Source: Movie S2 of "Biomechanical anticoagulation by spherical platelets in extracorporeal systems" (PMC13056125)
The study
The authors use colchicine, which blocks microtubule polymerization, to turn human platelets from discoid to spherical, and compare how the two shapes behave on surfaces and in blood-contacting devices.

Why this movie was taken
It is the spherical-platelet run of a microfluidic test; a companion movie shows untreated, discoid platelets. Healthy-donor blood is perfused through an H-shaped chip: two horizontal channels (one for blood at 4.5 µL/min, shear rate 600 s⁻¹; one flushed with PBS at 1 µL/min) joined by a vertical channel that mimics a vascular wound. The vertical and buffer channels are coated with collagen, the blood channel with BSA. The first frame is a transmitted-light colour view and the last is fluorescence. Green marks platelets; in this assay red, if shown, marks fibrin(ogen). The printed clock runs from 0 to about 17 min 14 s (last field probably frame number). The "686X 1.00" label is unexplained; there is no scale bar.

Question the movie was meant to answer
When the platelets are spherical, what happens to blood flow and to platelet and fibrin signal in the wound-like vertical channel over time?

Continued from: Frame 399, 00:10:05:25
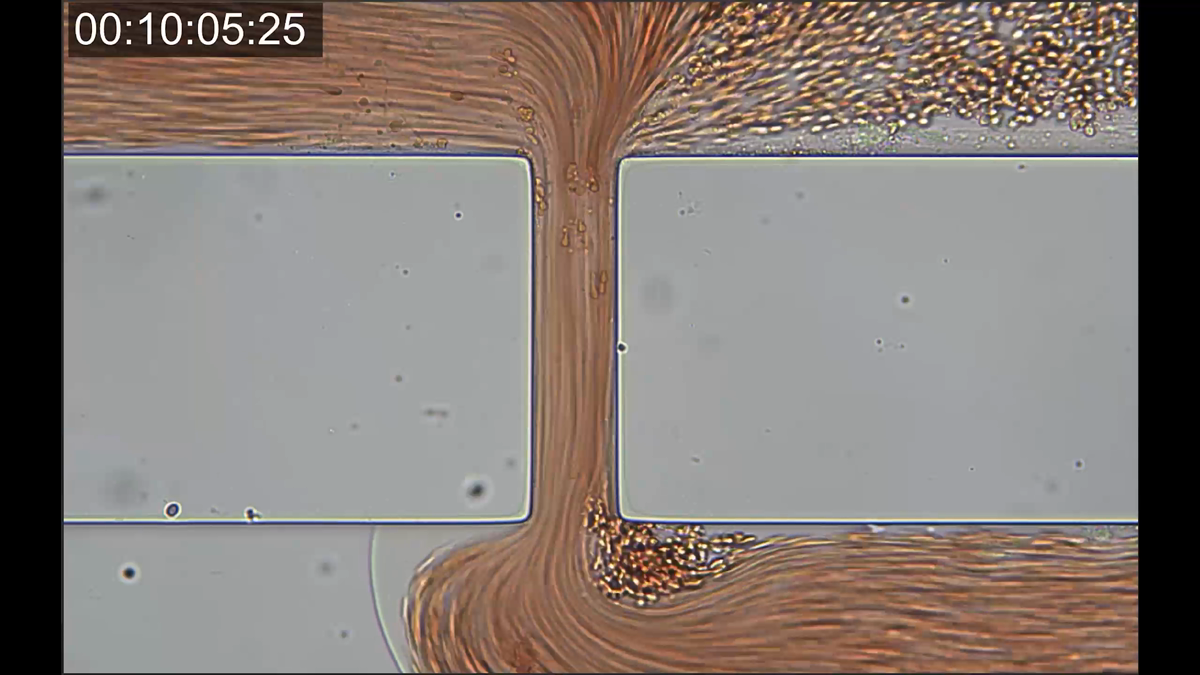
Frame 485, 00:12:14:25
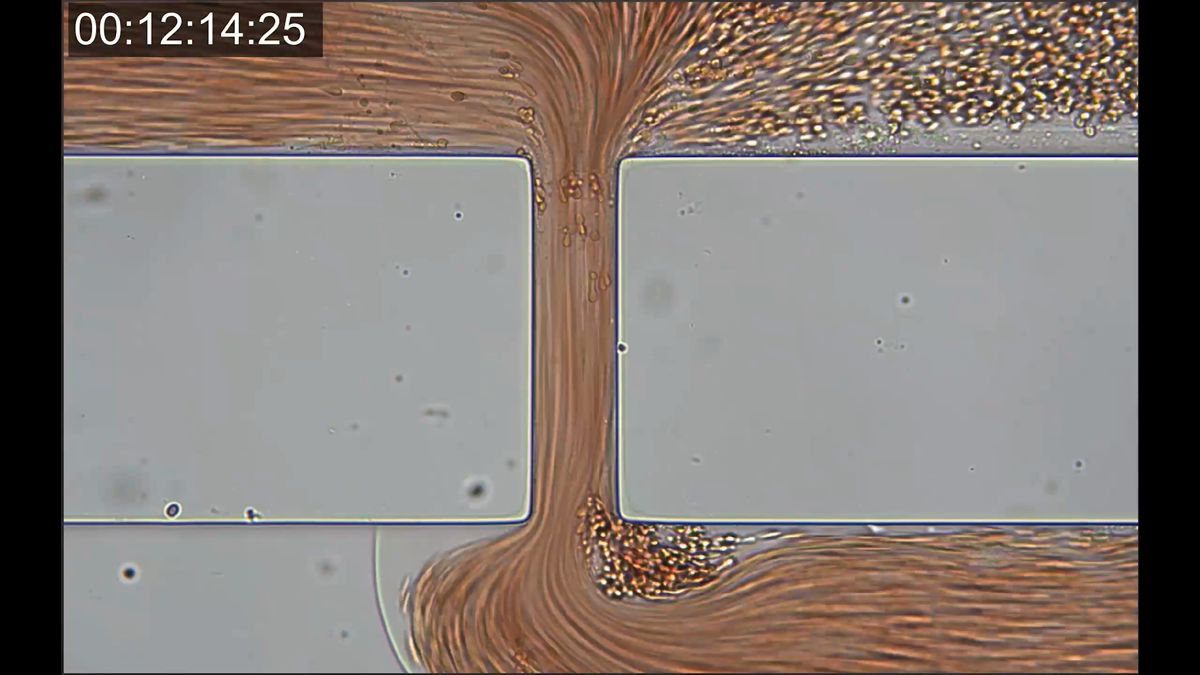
The wound has kept bleeding at about the same brisk rate for another two minutes, so the spherical platelets are still not producing an effective plug. Red cells blur into continuous streaks from wall to wall, and the escaping blood holds nearly the same front against the PBS. In similar bleeding chips, untreated healthy blood often seals within several minutes. Loss of the microtubule ring may reduce platelet delivery to the wall or weaken adhesion, but this view cannot separate those causes.

The exit-corner mass loosens and repacks without clear growth, which supports red cells being trapped in a slow pocket around a limited anchor. Near the passage entrance, several held cells persist and a few shift or join them, but no thick layer forms.

In the slow arm, the pale clump and nearby small round bodies also stay put. These could be platelets adhering despite the BSA coating, showing some attachment without build-up.

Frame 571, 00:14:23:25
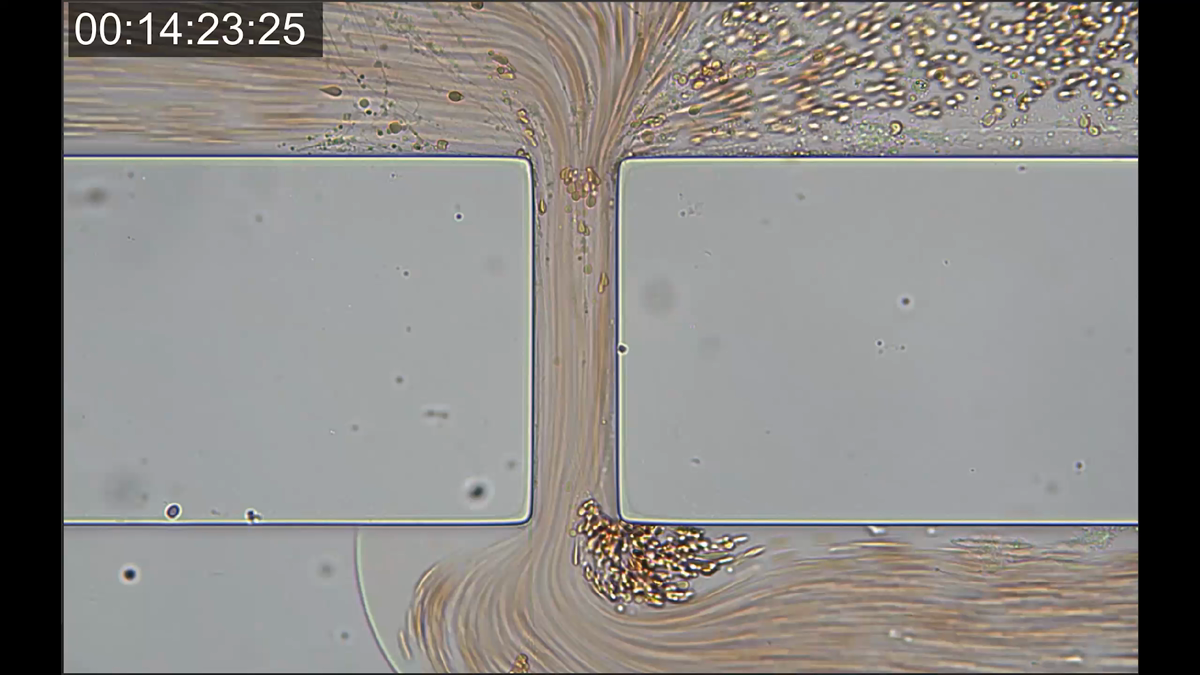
The wound stays open, and the blood leaving it has abruptly become poor in red cells. Until 13:29 flow and cell density stay much as before; at 13:32 red-cell signal has halved in both arms, the passage and the outflow, yet cells still streak rapidly through. The framing shifts and the exit-corner mass is rearranged at that moment, so the recording probably skips time and the thinning may have been less sudden than it looks. This is dilution rather than plugging, probably a buffer chase or red cells settling in the supply line, and it continues slowly afterwards. The clear rim ahead of the outflow widens slightly.

Thinner blood shows what has adhered. In the passage, only scattered held cells line the entrance, with no thick platelet layer. In the blood channel, small bodies, fine flow-aligned strands and tailed, teardrop-shaped red cells stay put, some in the places they held before the thinning, suggesting tethers to platelets, von Willebrand factor or fibrin. Granular patches along the slow arm's wall are probably adherent platelets.

The exit-corner mass persists with little loss, its cells trailing downstream. Simple pooling should gradually wash out, so this strengthens the case for an anchor, though slow exchange could still retain cells.

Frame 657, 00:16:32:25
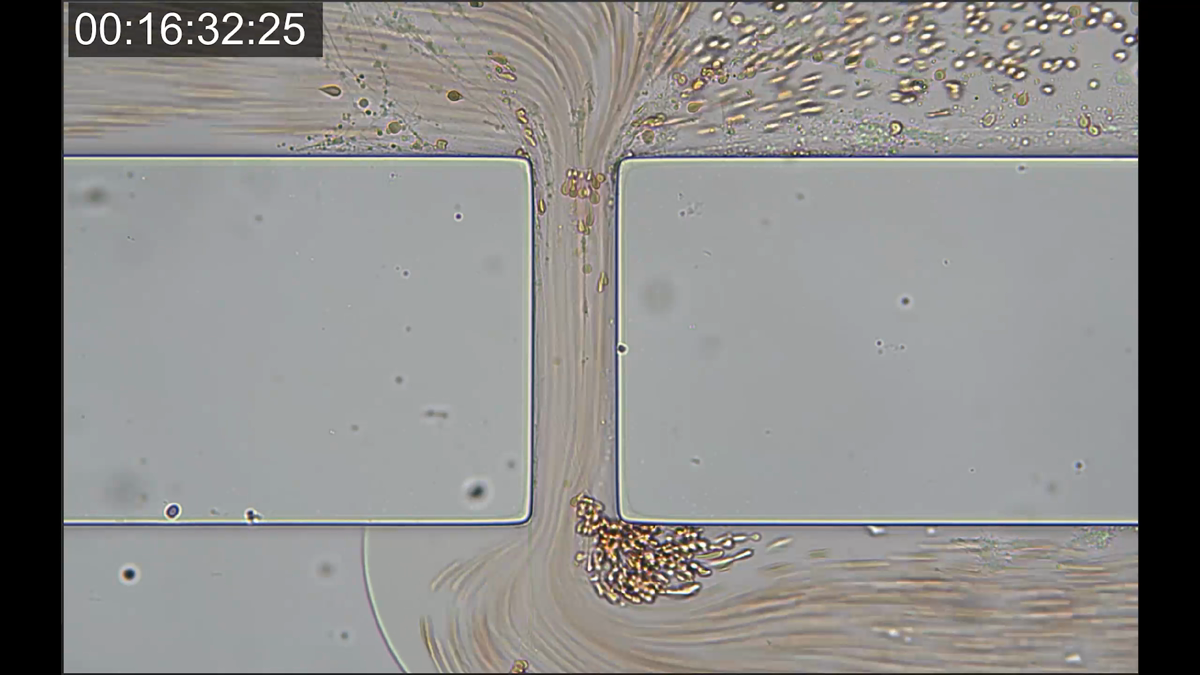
The wound is still open after more than 16 minutes, and the blood leaving it keeps losing red cells. Both arms thin gradually, most clearly the slow one, while the remaining cells still streak through the passage. The escaping fluid keeps a sharp optical edge against the PBS, with a cell-free rim inside it, so it probably still contains plasma. This favours red cells settling upstream over the buffer chase I suggested, though partial dilution remains possible. The edge shifts back and forth with little net movement, giving no sign of rising resistance.

The clearer slow arm shows many small round bodies and granular patches fixed near its wall, along with tailed red cells that hold their places. These bodies are probably adherent platelets, attached without forming a thick aggregate. The cells held at the passage entrance rearrange slightly but do not build up.

The exit-corner mass loses a little at its edges, yet its core persists as the supply of red cells falls. That supports real anchoring, perhaps by platelets or fibrin, but only at one corner.

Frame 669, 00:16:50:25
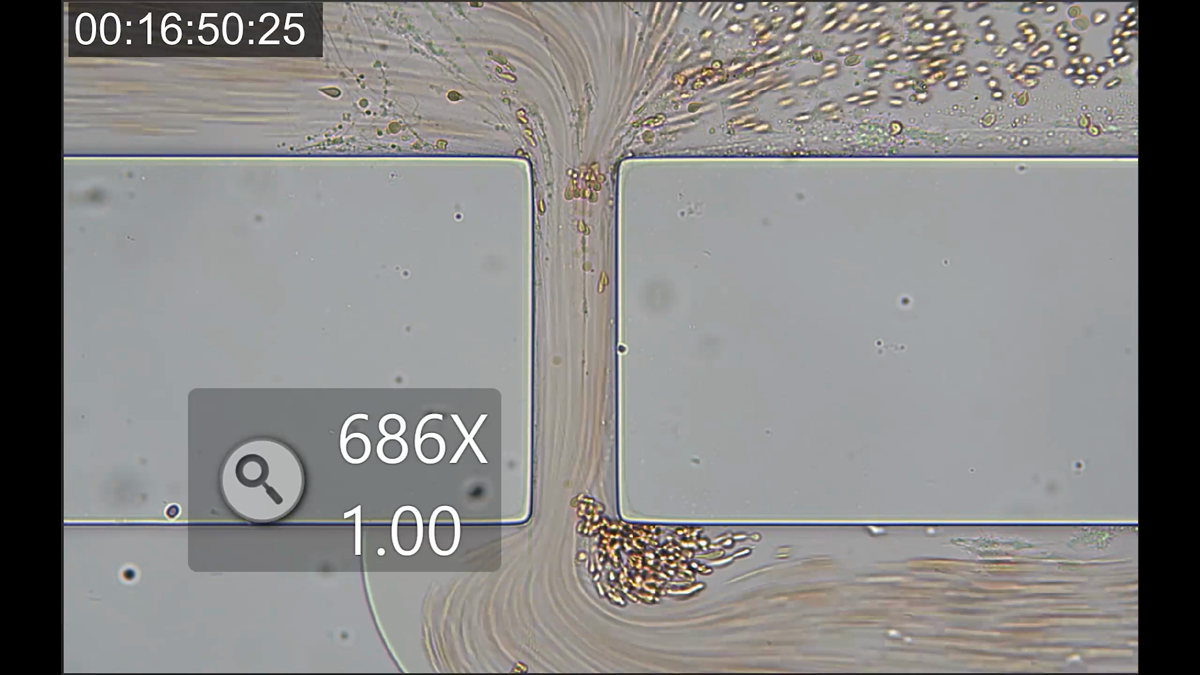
The wound stays open and its flow is essentially unchanged over these 18 seconds, so the attached material still forms no effective plug near the end of the run. Red cells pass through the passage as continuous streaks, and the edge between the escaping plasma and the PBS holds its place, with no sign of rising resistance. Red-cell density varies a little in the slow arm but does not clearly fall further, so the thinning I described is not steady at this timescale.

The held cells at the passage entrance shift slightly within their cluster without recruiting more, as expected of loose tethers. The tailed red cells and beaded strands in the blood channel stay fixed, and the exit-corner mass keeps its core and footprint, rearranging only at its trailing edge. This supports local anchoring, probably by platelets, von Willebrand factor or fibrin, which fluorescence could help distinguish. The magnification label is an on-screen display; the view itself does not change scale.

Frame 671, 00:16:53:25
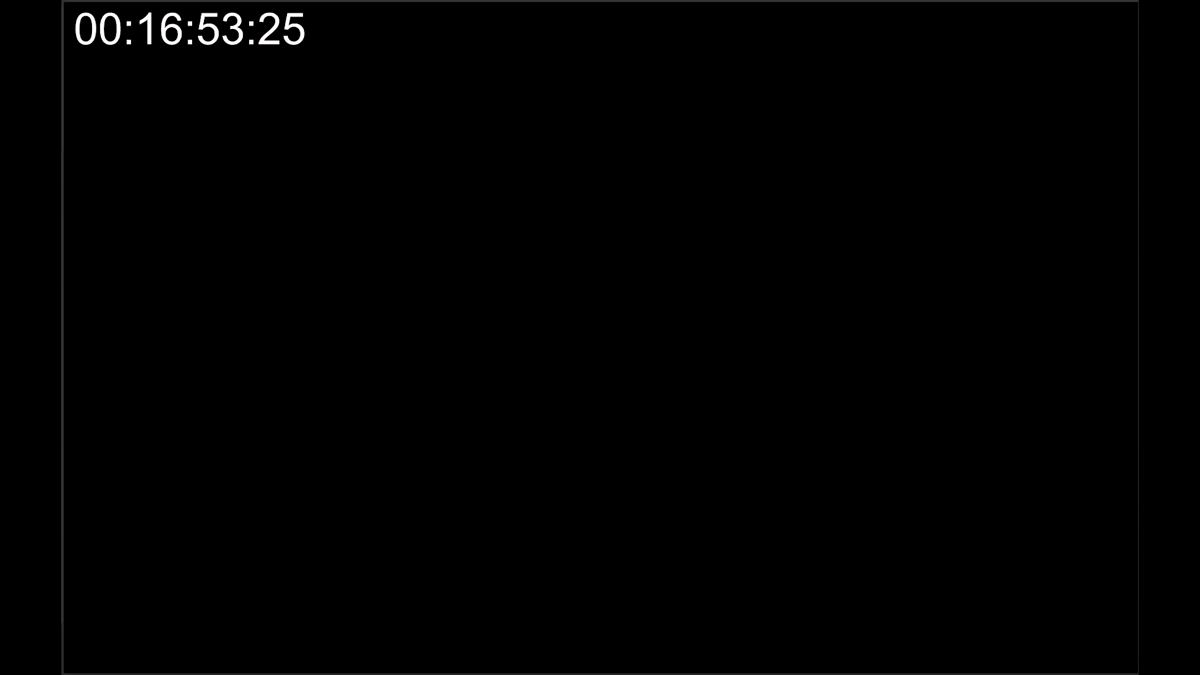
The blood and adherent cells cannot be followed at this moment, so nothing new can be said about whether the wound is still leaking. Three seconds earlier, red cells were streaming through the passage, and even a strong plug would be unlikely to form in that time. The view has gone dark, probably because transmitted light was switched off ahead of fluorescence, and no platelet signal emerges even with brightening. That is not evidence that platelets are absent, because the excitation light may not be on yet.

The coming fluorescence can test what the red cells could not show. If platelets anchor the exit-corner mass, the platelet label should mark its core and the cells held at the passage entrance. Fibrin(ogen) signal there, if that channel is shown, would support a fibrin scaffold. Label confined to scattered bodies in the blood channel would instead point to attachment without plug-building.

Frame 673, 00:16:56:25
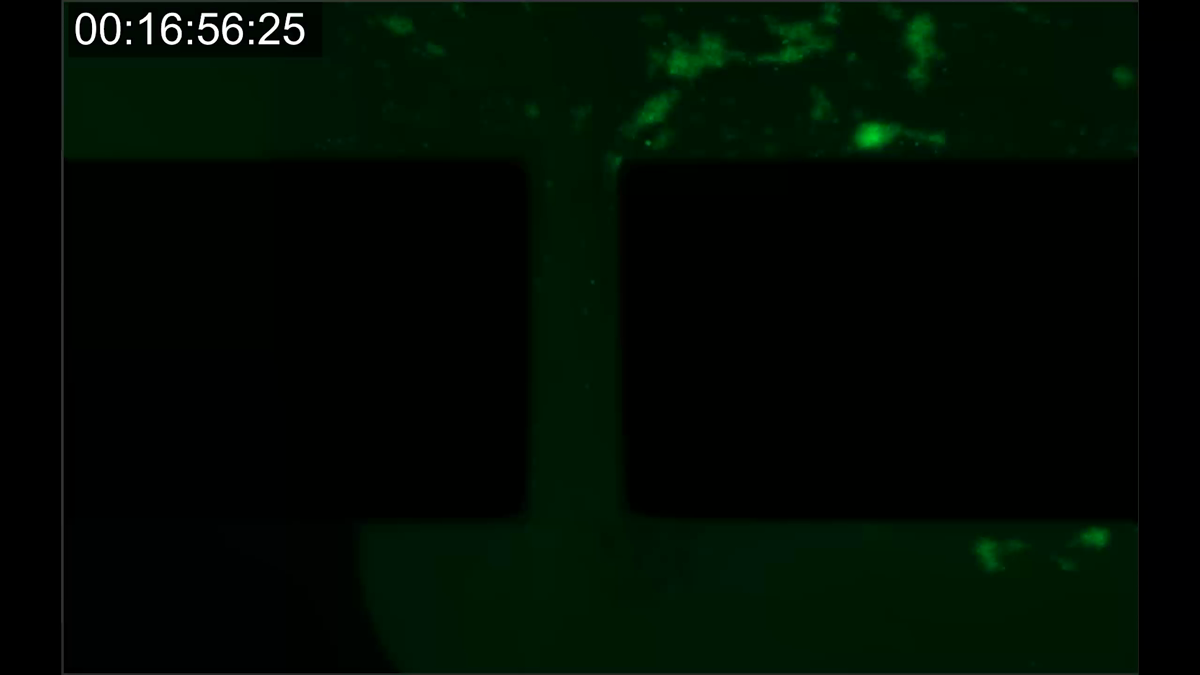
The platelets have attached and clumped, but mostly in the BSA-coated blood channel rather than inside the collagen-lined wound. Platelet label marks irregular aggregates concentrated in the slow arm, some slanting toward the passage entrance, with a small patch on the entrance corner. The brightest aggregate lies exactly on the pale clump held near the wall since about 0:20, so that clump was platelets from the start of the run. Two patches on the collagen-coated wall of the buffer channel, farther downstream, likewise match pale granular masses seen in transmitted light. The passage itself holds only scattered specks. Faint, diffuse signal fills the passage and still ends sharply against the dark PBS, so blood, probably labelled plasma plus moving platelets, still occupies the outflow and the wound appears open.

The exit corner shows no distinct platelet signal; its red cells stand out as slightly darker mottling, which weakens my idea that platelets anchor that mass, although packed red cells could mask a few. The small round bodies along the slow arm's wall and the beaded strands of the fast arm carry only faint label, so fewer of them than I thought may be platelets.

The aggregates may have stuck through adsorbed von Willebrand factor or fibrinogen, or arrived preformed. No fibrin(ogen) channel is evident, so fibrin remains untested.

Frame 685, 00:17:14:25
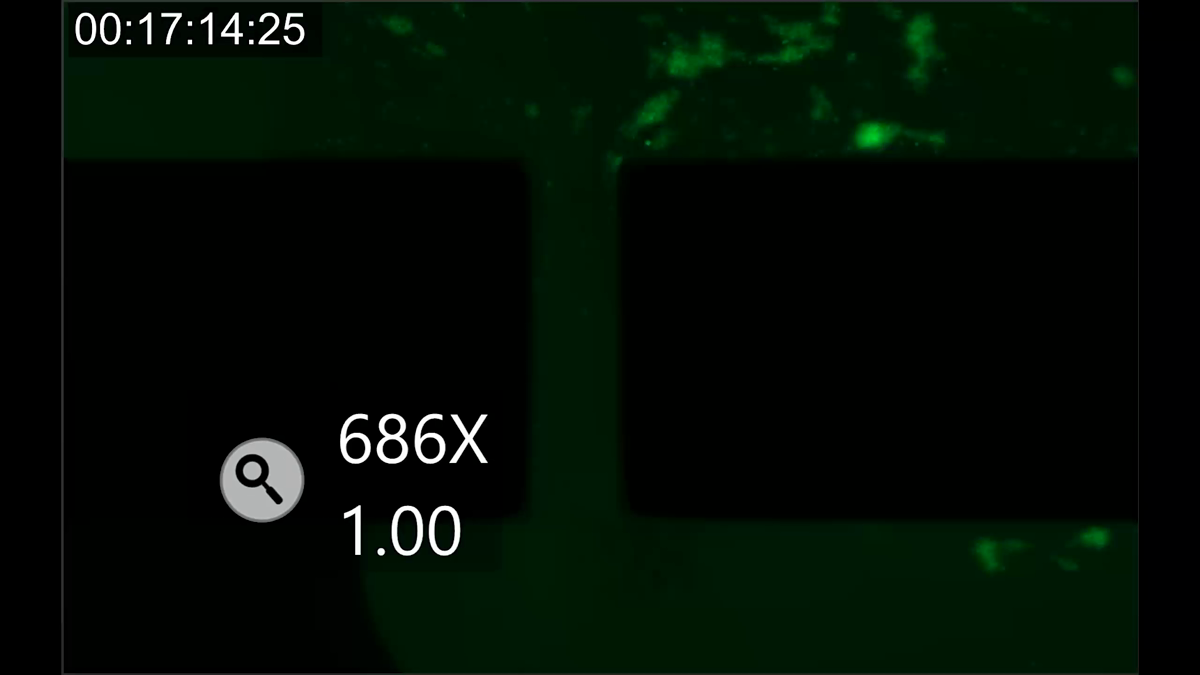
The platelet aggregates stay firmly attached and do not visibly grow over these last 18 seconds, and the wound still lacks a plug. Each labelled clump in the BSA-coated blood channel, the small patch on the entrance corner and the patches downstream in the buffer channel keep their shape and position; a brief softening was a focus shift. In the collagen-lined passage, most of the few fine specks also hold their places, so single platelets or very small clumps are being retained there; one or two change position or vanish and were probably passing or briefly held. Collagen therefore captures some spherical platelets, but they do not recruit others into a layer.

Diffuse label still fills the passage and meets the dark PBS at nearly the same edge, consistent with continuing outflow, although flow cannot be measured here.

Spherical platelets in this run could therefore adhere and aggregate, but they did not build a closing plug on collagen. Impaired capture or weak retention through altered shape could explain this. So could direct drug effects: in other work, colchicine reduced collagen-induced aggregation and GPVI-driven oxidant signalling even at concentrations below those used to disrupt microtubules (PMC8184800). The discoid run is needed for comparison. Fibrin remains untested.

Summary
The chip models bleeding: blood escapes through a collagen-lined passage into a PBS-flushed channel, and platelets caught on collagen should build a fibrin-stabilised plug. Here the platelets are colchicine-treated and spherical, and the wound was never seen to close.

Red cells filled the passage at 0:00. Flow sagged from about 0:45 and recovered suddenly at 1:56; it sagged again after 4:00 and partly recovered after 4:29. It was higher at 4:47 and higher again at 6:08, but both steps fall where the recording appears to skip time, as it also does near 7:23, 9:53 and 13:32. The reversals fit changing pressure better than plugging. A trapped air bubble was gone by 8:44. The outflow retreated slowly from 7:23 to 9:50, stood farther upstream again at 9:53, and stayed brisk until transmitted light ended, around 16:50. Red cells were half as dense at 13:32 and kept thinning, probably by settling upstream or dilution, while still streaking through.

Held red cells were present at the exit corner by 6:08, compacted into a mass by 6:38 and persisted, narrowing only part of the opening. A few cells stayed held at the passage entrance. Fluorescence, from 16:56, showed platelet aggregates mainly in the slow arm of the BSA-coated blood channel, with only specks in the wound. The brightest aggregate is a pale clump that had been attached since about 0:20.

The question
With spherical platelets, blood kept flowing through the wound and no closing plug formed. This part is answered clearly: red cells stream through at 0:00, 4:47, 9:59 and 16:32, and continued outflow at 17:14 is inferred only from diffuse label meeting the PBS. In the companion discoid run (Movie S1), pale adherent material lines the passage walls by about 1 minute, the outflow is a trickle by about 5:00, and the steady stream has stopped by about 6:00.

Platelet signal is answered partly. At 17:14 aggregates lie in the blood channel and downstream in the buffer channel, with a few small fixed specks in the passage. Label was seen only at the end, but the brightest aggregate and a downstream patch can be traced back in transmitted light, to about 0:20 and 6:05. Fibrin is not answered, because no red signal or evident fibrin channel appears.

The contrast with Movie S1 supports failed plugging in treated blood, but not shape as the only cause. These are single runs with different flow histories; the bubble and apparent gaps complicate timing; and colchicine itself reduces platelet aggregation to collagen (PMC8184800).

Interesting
1. Platelets aggregated on BSA more than in the collagen passage, mostly in the slow arm, and the brightest aggregate was there by 0:20 without obvious growth over 16 minutes. Preformed clumps, low shear, or adsorbed fibrinogen or von Willebrand factor could explain this. The location and early start are clear; the cause is uncertain. Matching shear in both regions, checking the blood for clumps before perfusion, blocking αIIbβ3 or GPIb, and imaging label throughout would test it.

2. The exit-corner red-cell mass persisted for about 10 minutes and survived red-cell thinning, yet showed no distinct platelet label. Fibrin, red-cell adhesion or a slow pocket could hold it; it was rearranged whenever the flow state changed, which favours loose binding. I am confident it persisted, not why; red cells may mask fluorescence. Labelled fibrin(ogen), thrombin inhibition, tracer beads and a cell-only wash would separate these.

3. Tailed red cells and beaded strands stayed fixed in the blood channel, clearest at 16:32; one tailed cell had held since 7:23, and the strands carried only faint platelet label. The tails suggest flow stretching tethered cells, perhaps on von Willebrand factor, fibrin or platelets; in other work stressed red cells bind von Willebrand factor strings without platelets (PMC6053440). Tethering is fairly likely; the molecule is a guess. Antibody staining, ADAMTS13 or plasmin could identify it, and a vehicle control would show whether colchicine matters.

